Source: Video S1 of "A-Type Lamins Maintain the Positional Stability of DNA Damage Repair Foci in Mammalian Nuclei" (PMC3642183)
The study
The authors damage DNA in cultured cells with lasers, ionising radiation or drugs, and study the localisation, mobility and binding partners of the nuclear structural protein lamin A, and the behaviour of DNA repair foci.

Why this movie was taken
It follows a DNA repair marker in living cells around the time of focal damage. The cells are a human U2OS line stably co-expressing GFP-lamin A and dsRed-53BP1TD (dsRed fused to the mTudor domain of the repair factor 53BP1, used to mark sites of DNA damage). Only the red dsRed-53BP1TD channel is shown; companion videos show the green channel and the merge. Cells were pre-sensitised with Hoechst and damaged with a 405 nm laser; the methods describe a circle about 1 µm across, and the related figure one spot per cell. Spot positions are not marked here. Frames are maximum projections of confocal z-stacks, 1 min apart as acquired. Single panel; no clock or scale bar visible; total duration and exact moment of damage not stated.

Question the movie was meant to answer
How is dsRed-53BP1TD distributed in the nuclei over time around focal laser damage, and does that distribution change?

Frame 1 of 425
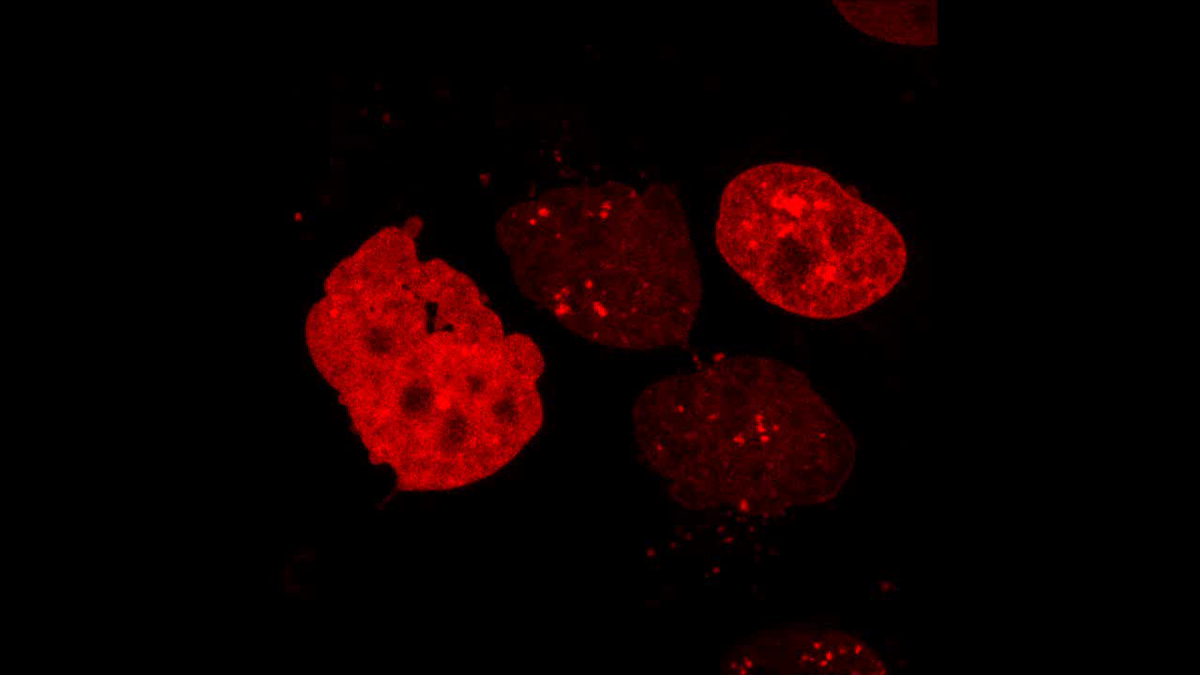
The dsRed-53BP1TD reporter is reading out where damaged chromatin lies inside living U2OS nuclei. From other work, 53BP1's tandem Tudor domain binds histone H4 methylated at lysine 20, and around double-strand breaks, ATM signalling and RNF8/RNF168 ubiquitination help 53BP1 accumulate into foci within minutes. The marker therefore moves between a mobile nucleoplasmic pool and a chromatin-bound pool. Hoechst sensitises DNA to the 405 nm laser, so the experiment asks whether that pool redistributes to a small injured spot, and whether it stays there.

The nuclei start out in different states. The large, lobed nucleus carries abundant reporter spread through its nucleoplasm, excluded from nucleoli and from sharp internal gaps that are probably envelope folds; its small protrusion and irregular outline suggest abnormal nuclear architecture, common in tumour lines. The smaller oval nucleus combines a strong diffuse pool with irregular bright patches. Two dimmer nuclei, and one partly in view, hold discrete foci over little free reporter, consistent with endogenous breaks or replication-stress bodies, though aggregated dsRed could look similar. Puncta outside the nuclei are probably such aggregates or lysosomal reporter, not repair sites. No focus can yet be assigned to the laser, because neither its timing nor its targets are marked.

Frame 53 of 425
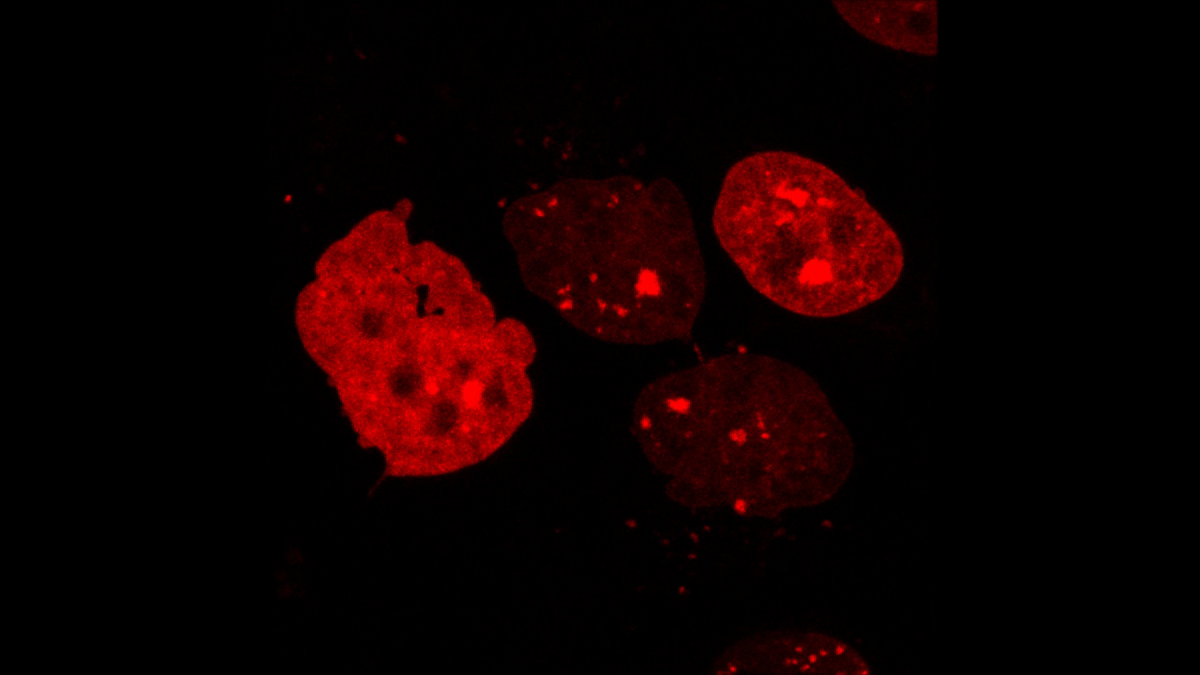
Each of the four fully visible nuclei is now concentrating dsRed-53BP1TD at one dominant site, the pattern expected from one laser spot per cell. Each acquired image is held for about four video frames, so only about 12 minutes have passed. In the dim nuclei the site is clear within one or two images; above the strong pool of the lobed nucleus the same early rise stands out only after about five, beside a nucleolus. All four sites rise fastest in the first eight or so minutes and then slow. The oval nucleus intensifies a weak patch while its other large patch persists, and the visible parts of the edge nuclei show no comparable accumulation. The shared start suggests that damage came just before, or near, the first image.

This pace fits other work, in which 53BP1 starts to gather after a lag of one to two minutes and then accumulates over about five (PMC3408406), because histone modification must first create binding sites on flanking chromatin. Binding probably spreads beyond the illuminated spot. Most older foci persist, so recruitment does not simply empty them. In the lower dim nucleus one bead of the central cluster enlarges as its neighbours weaken, and two foci at the nuclear edge strengthen. The nucleoplasm dims by roughly a tenth, through capture or bleaching; this channel cannot separate them.

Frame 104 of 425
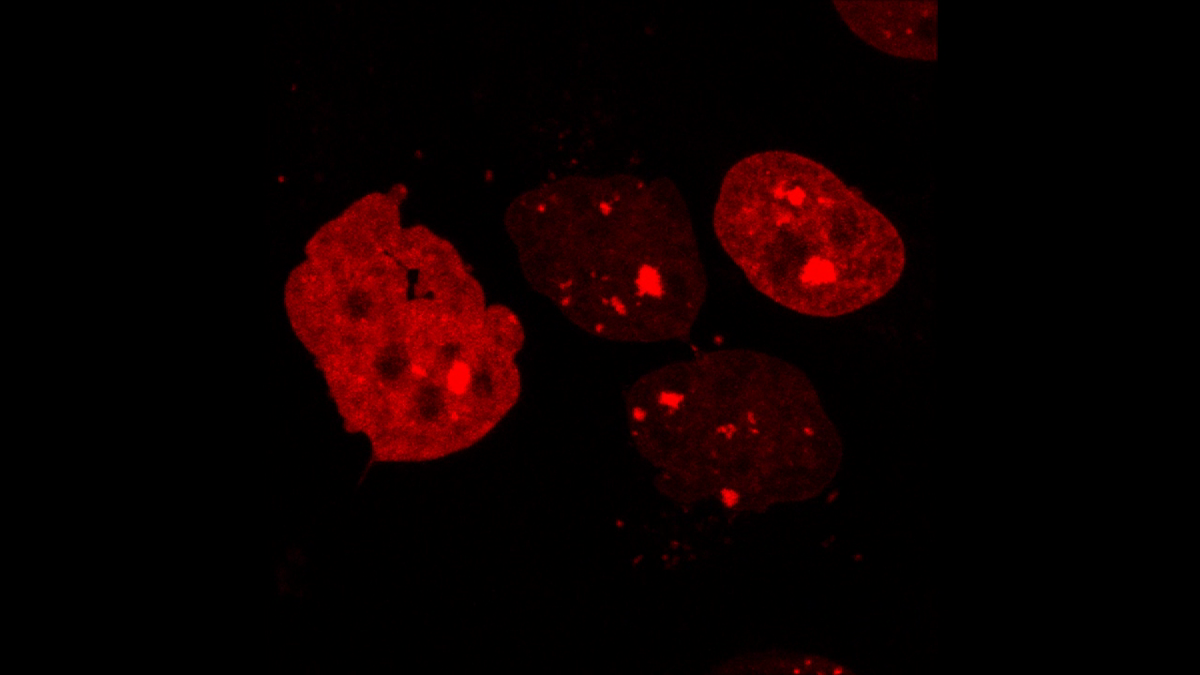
The repair compartments are growing more slowly now, and none is lost. Over these 12 minutes the dominant dsRed-53BP1TD sites of both dim nuclei widen by a little under a fifth, the lobed nucleus's site enlarges too and stands out more sharply from a dimming nucleoplasm, and the oval nucleus's site has nearly levelled off. Binding sites are therefore still spreading through damaged chromatin, although much less than at first. The lobed nucleus's site stays wedged beside the same nucleolus as the whole nucleus drifts, so the reporter is held on chromatin that moves with the nucleus. Retention probably means that binding sites outlast individual molecules, which in other work exchange in foci with a half-time of about 20 seconds (PMC12461648); unrepaired breaks or slowly erased histone marks could both sustain it.

The smaller foci are less stable. In the upper dim nucleus some fade while others become compact and brighter, and in the oval nucleus the second patch condenses. In the lower dim nucleus the central focus fragments, a far-side punctum present from the start brightens again, and the bottom edge focus nearly doubles in area, reaching about 60% of the presumed laser site's signal and making that assignment less certain. Merging, local turnover or movement in depth could explain these changes, since projections hide separation along the optical axis.

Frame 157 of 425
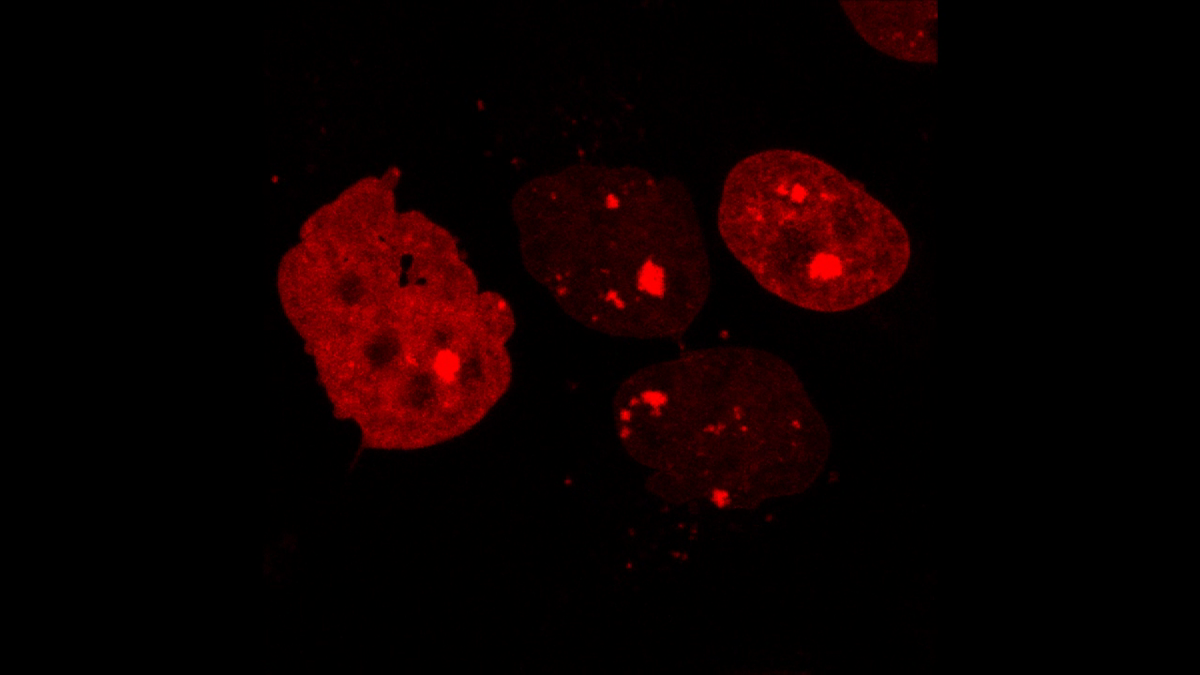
The lobed and oval nuclei have nearly stopped enlarging their repair compartments, while both dim nuclei still add to theirs slowly over these 12 minutes. The lobed nucleus's dsRed-53BP1TD site becomes slightly broader at almost constant length, so it looks less elongated while staying beside the same nucleolus. Its binding sites have probably spread a little sideways, although rotation in the projection could look similar. The upper dim nucleus's site widens by roughly a tenth, so recruitment still exceeds loss there even as the whole nucleus dims.

Minor foci keep turning over around these sites. The lobed nucleus loses most of its weak focus between nucleoli, while a punctum in its side lobe becomes clearer. The upper dim nucleus loses a peripheral focus but keeps a compact, bright one. In the lower dim nucleus the central foci thin as satellites strengthen along the adjacent edge, perhaps through fragmentation or separate recruitment. Fading could reflect repair, but loss of the marker alone does not prove rejoining. The nucleoplasm dims by about a tenth in all four nuclei, whether or not the main site is growing, so bleaching probably contributes.

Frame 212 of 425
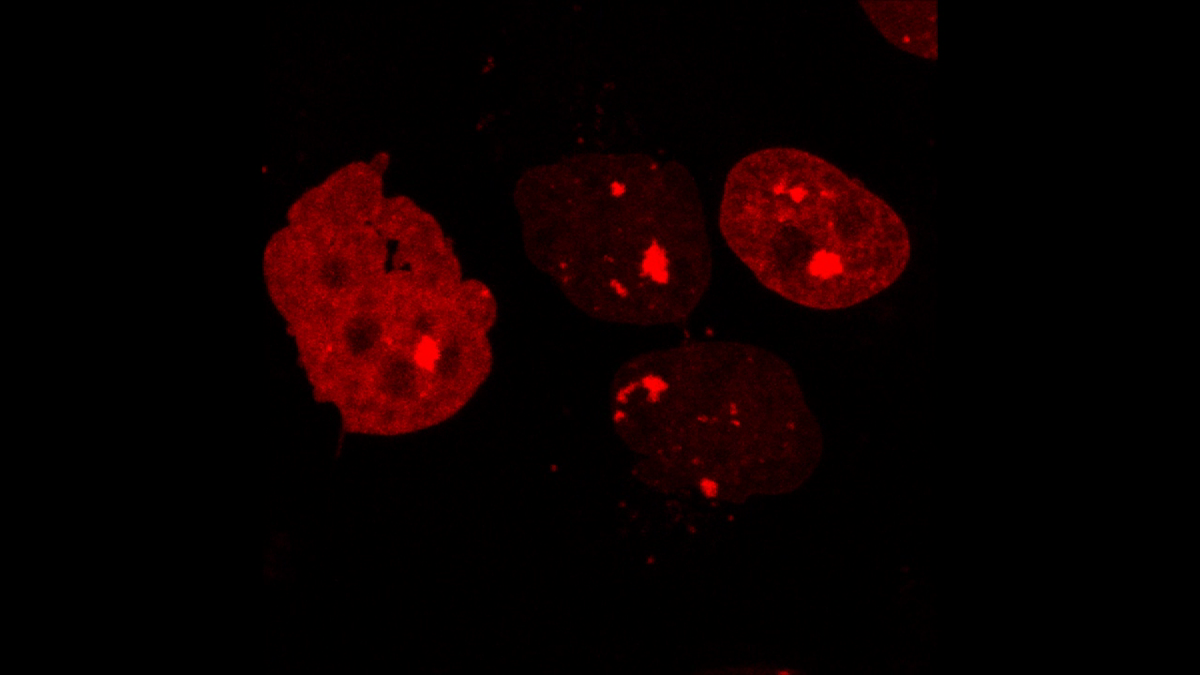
The nuclei keep their main repair compartments through this interval, about another 13 minutes, while the chromatin within them slowly rearranges. The lobed nucleus holds its dsRed-53BP1TD site beside the same nucleolus as the whole nucleus drifts. The upper dim nucleus still enlarges its site by about a tenth while reshaping it from blocky to more tapered. Retained binding with changing outlines fits flexible chromatin with some continued recruitment, although slight nuclear tilting could contribute.

The lower dim nucleus changes most: its satellites, previously separate beads, draw into an arc joined to the presumed laser site, with one focus still apart. This weakens the fragmentation idea and suggests gradual clustering or marker spreading along neighbouring chromatin, though overlap in depth could mimic fusion. Its opposite edge focus stays compact.

Puncta outside the nuclei reposition independently of nuclear foci, as expected for mobile cytoplasmic bodies rather than chromatin-bound repair sites.

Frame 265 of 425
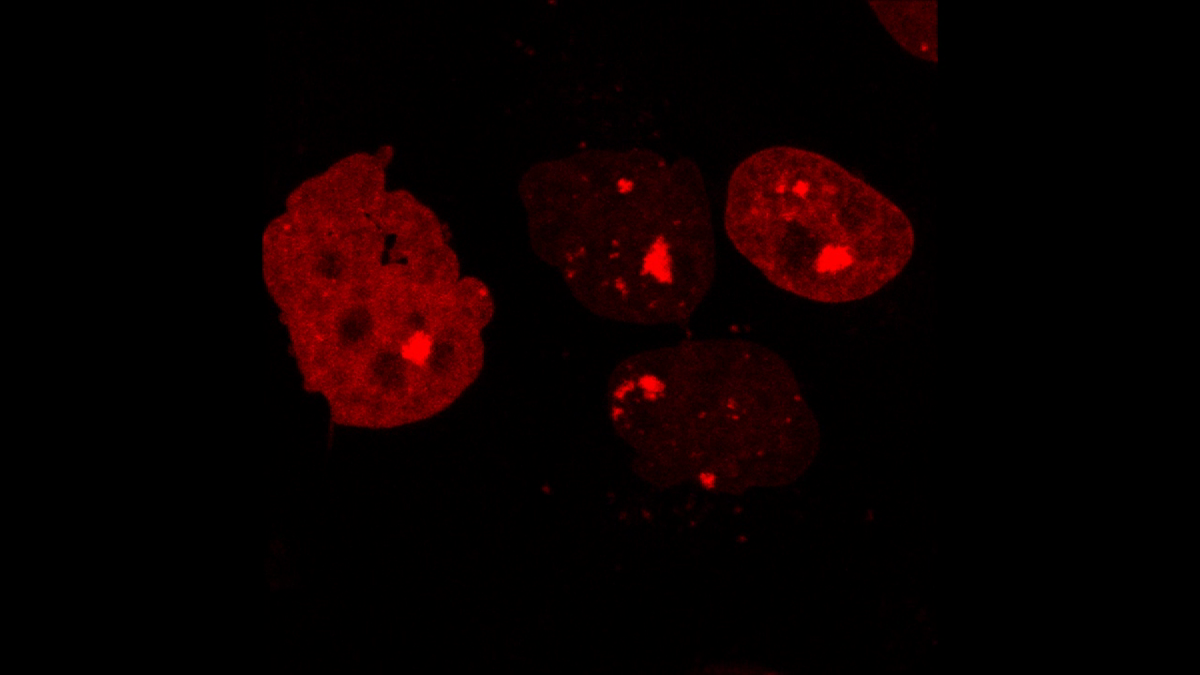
The nuclei keep their dominant repair compartments while small foci form and dissolve around them, so stable and short-lived dsRed-53BP1TD binding coexist in the same nucleus. The clearest change is in the upper dim nucleus: its short elongated focus breaks into a smaller, patchier one, and several puncta emerge above it and along the nearby margin. Some could be fragments, but those at the margin more likely mark separate recruitment at new or previously weak lesions. Replication stress or imaging light could supply such breaks, though movement in depth is also possible.

In the lower dim nucleus the arc loosens into beads and its link to the presumed laser site thins, so the earlier apparent joining was not lasting fusion. Its opposite edge focus loses about a third of its area within some 12 minutes, much more than the few per cent by which the nucleoplasm dims, so binding there is falling locally or the focus is moving in depth. The lobed nucleus gains a faint punctum near its margin, away from its dominant site, which becomes broader and more rounded beside the same nucleolus. The oval nucleus's secondary patch weakens, through marker loss or bleaching, while its main site persists.

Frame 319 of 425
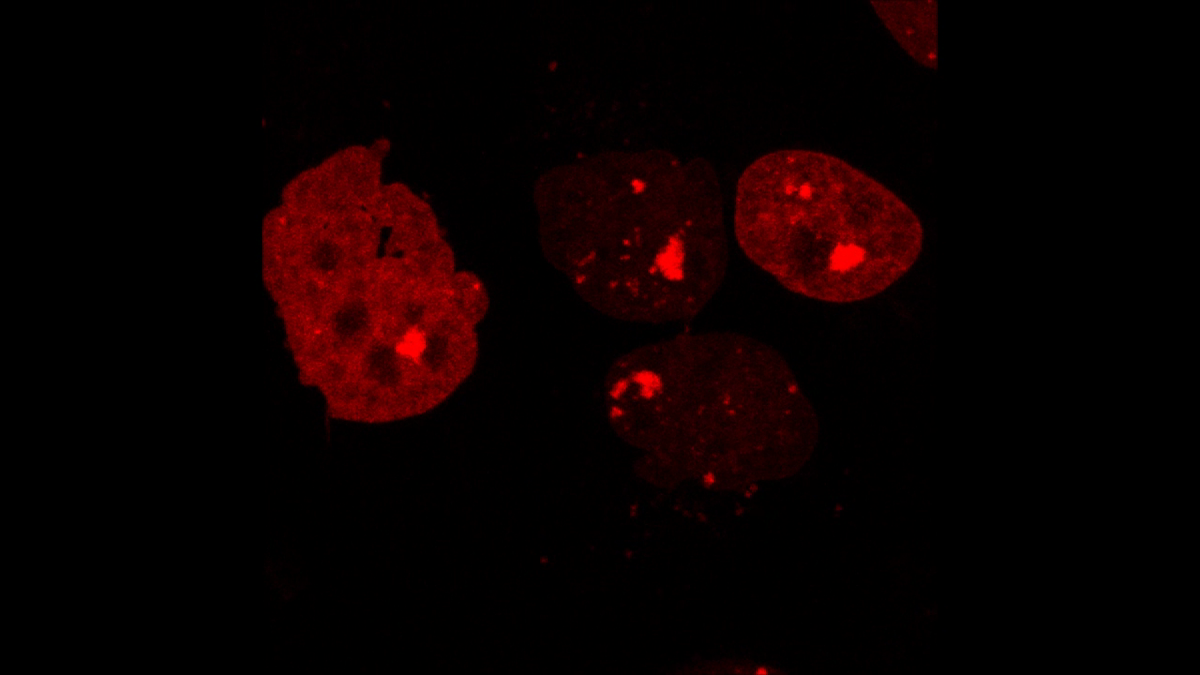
The nuclei still retain dsRed-53BP1TD on their dominant damaged domains, while smaller sites gain or lose it individually. In the lower dim nucleus, the edge focus that once came closest to the presumed laser site in signal loses more than half its remaining area in about 13 minutes, whereas the main cluster persists and partly re-bridges to its neighbouring beads. This modestly favours the cluster as the laser site. The edge focus's decline while other foci persist suggests local loss of binding sites, possibly through repair, since bleaching alone should dim foci more uniformly; movement in depth remains possible. A punctum at the far margin strengthens within a few minutes and then stays bright with the nucleus, while a nearby extranuclear body passes by and leaves.

In the upper dim nucleus, the patchy focus beside the dominant site separates into several puncta, and tiny satellites appear around the tapered tip of the main site, probably through uneven chromatin loosening or local recruitment. The oval nucleus's two secondary foci separate more cleanly and a faint punctum emerges near its margin. The bright focus in the bottom nucleus mainly drifts into view, so it is not evidence of new damage.

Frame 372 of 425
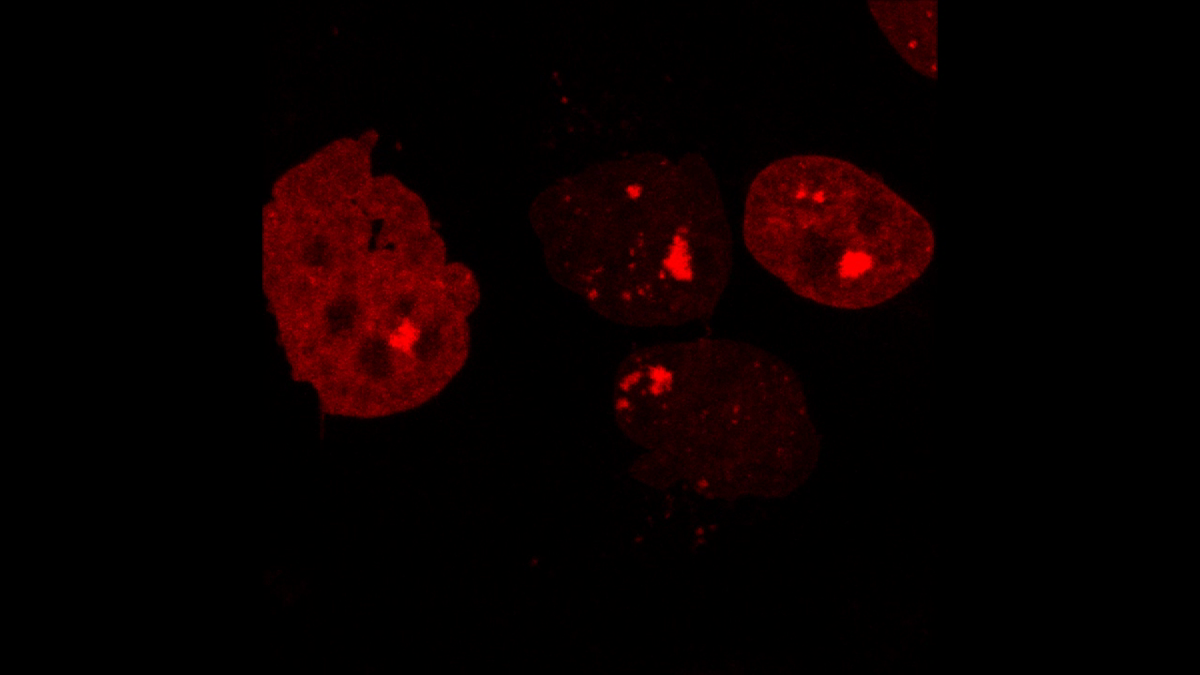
The nuclei keep dsRed-53BP1TD on their dominant damaged domains late in the movie, while minor foci decay one by one. In the lower dim nucleus, the far-margin punctum that had strengthened loses most of its signal within about 12 minutes, so that recruitment was temporary. The edge focus that once came closest to the main cluster in signal keeps dimming. The cluster persists but becomes more ragged, probably as chromatin loosens or binding sites are lost unevenly.

The lobed nucleus's side-lobe punctum fades by about a third but does not vanish, and the bright area of its main site shrinks by about a fifth, while the nucleoplasm dims by about a tenth. Bleaching therefore explains part of the change, with some local loss of binding probable. The oval nucleus's paired foci become more equal as the brighter one shrinks, while its main site stays compact. The upper dim nucleus's main site narrows as beads draw up against its tip.

A punctum strengthens in the partly visible upper nucleus, whose visible part shows no laser-like domain. This supports some minor foci arising from endogenous or imaging-induced damage, although movement in depth is possible.

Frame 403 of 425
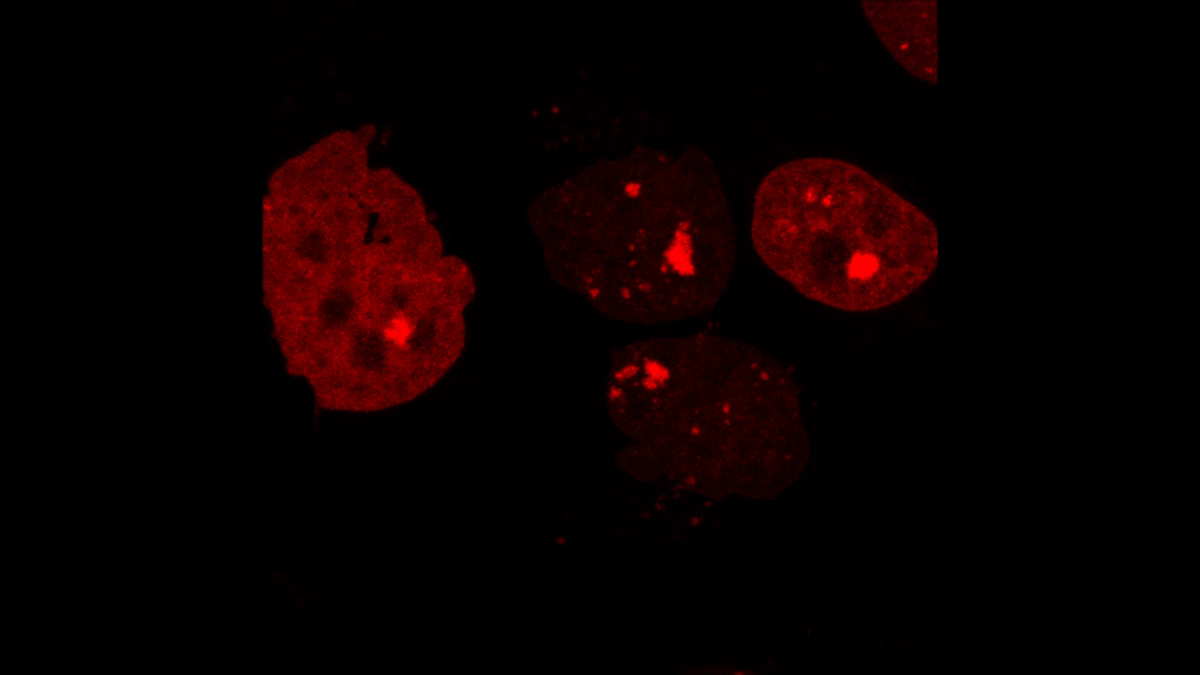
The lower dim nucleus is still recruiting dsRed-53BP1TD to new or previously weak sites, about an hour and a half into the movie. An interior punctum rises from near background to a clear focus within about seven minutes, an older central focus brightens again, and another punctum emerges near the far margin, some distance from the one that had faded. All build over successive time points and move with the nucleus, so they are probably chromatin-bound. They could mark fresh endogenous or imaging-induced breaks, or slow marking of older lesions, although movement in depth remains possible. Meanwhile, the opposite edge focus dims further, so gain and loss of binding continue side by side within one nucleus.

The main sites persist in all four nuclei. The upper dim nucleus's site lengthens as a bead at its tip joins it, the oval nucleus's becomes slightly rounder while its paired secondary foci weaken, and the lobed nucleus's shrinks and dims modestly beside its nucleolus. Local loss of binding sites or bleaching could explain these declines. None of the dominant domains dissolves, so retention at the presumed laser damage outlasts that at many minor foci.

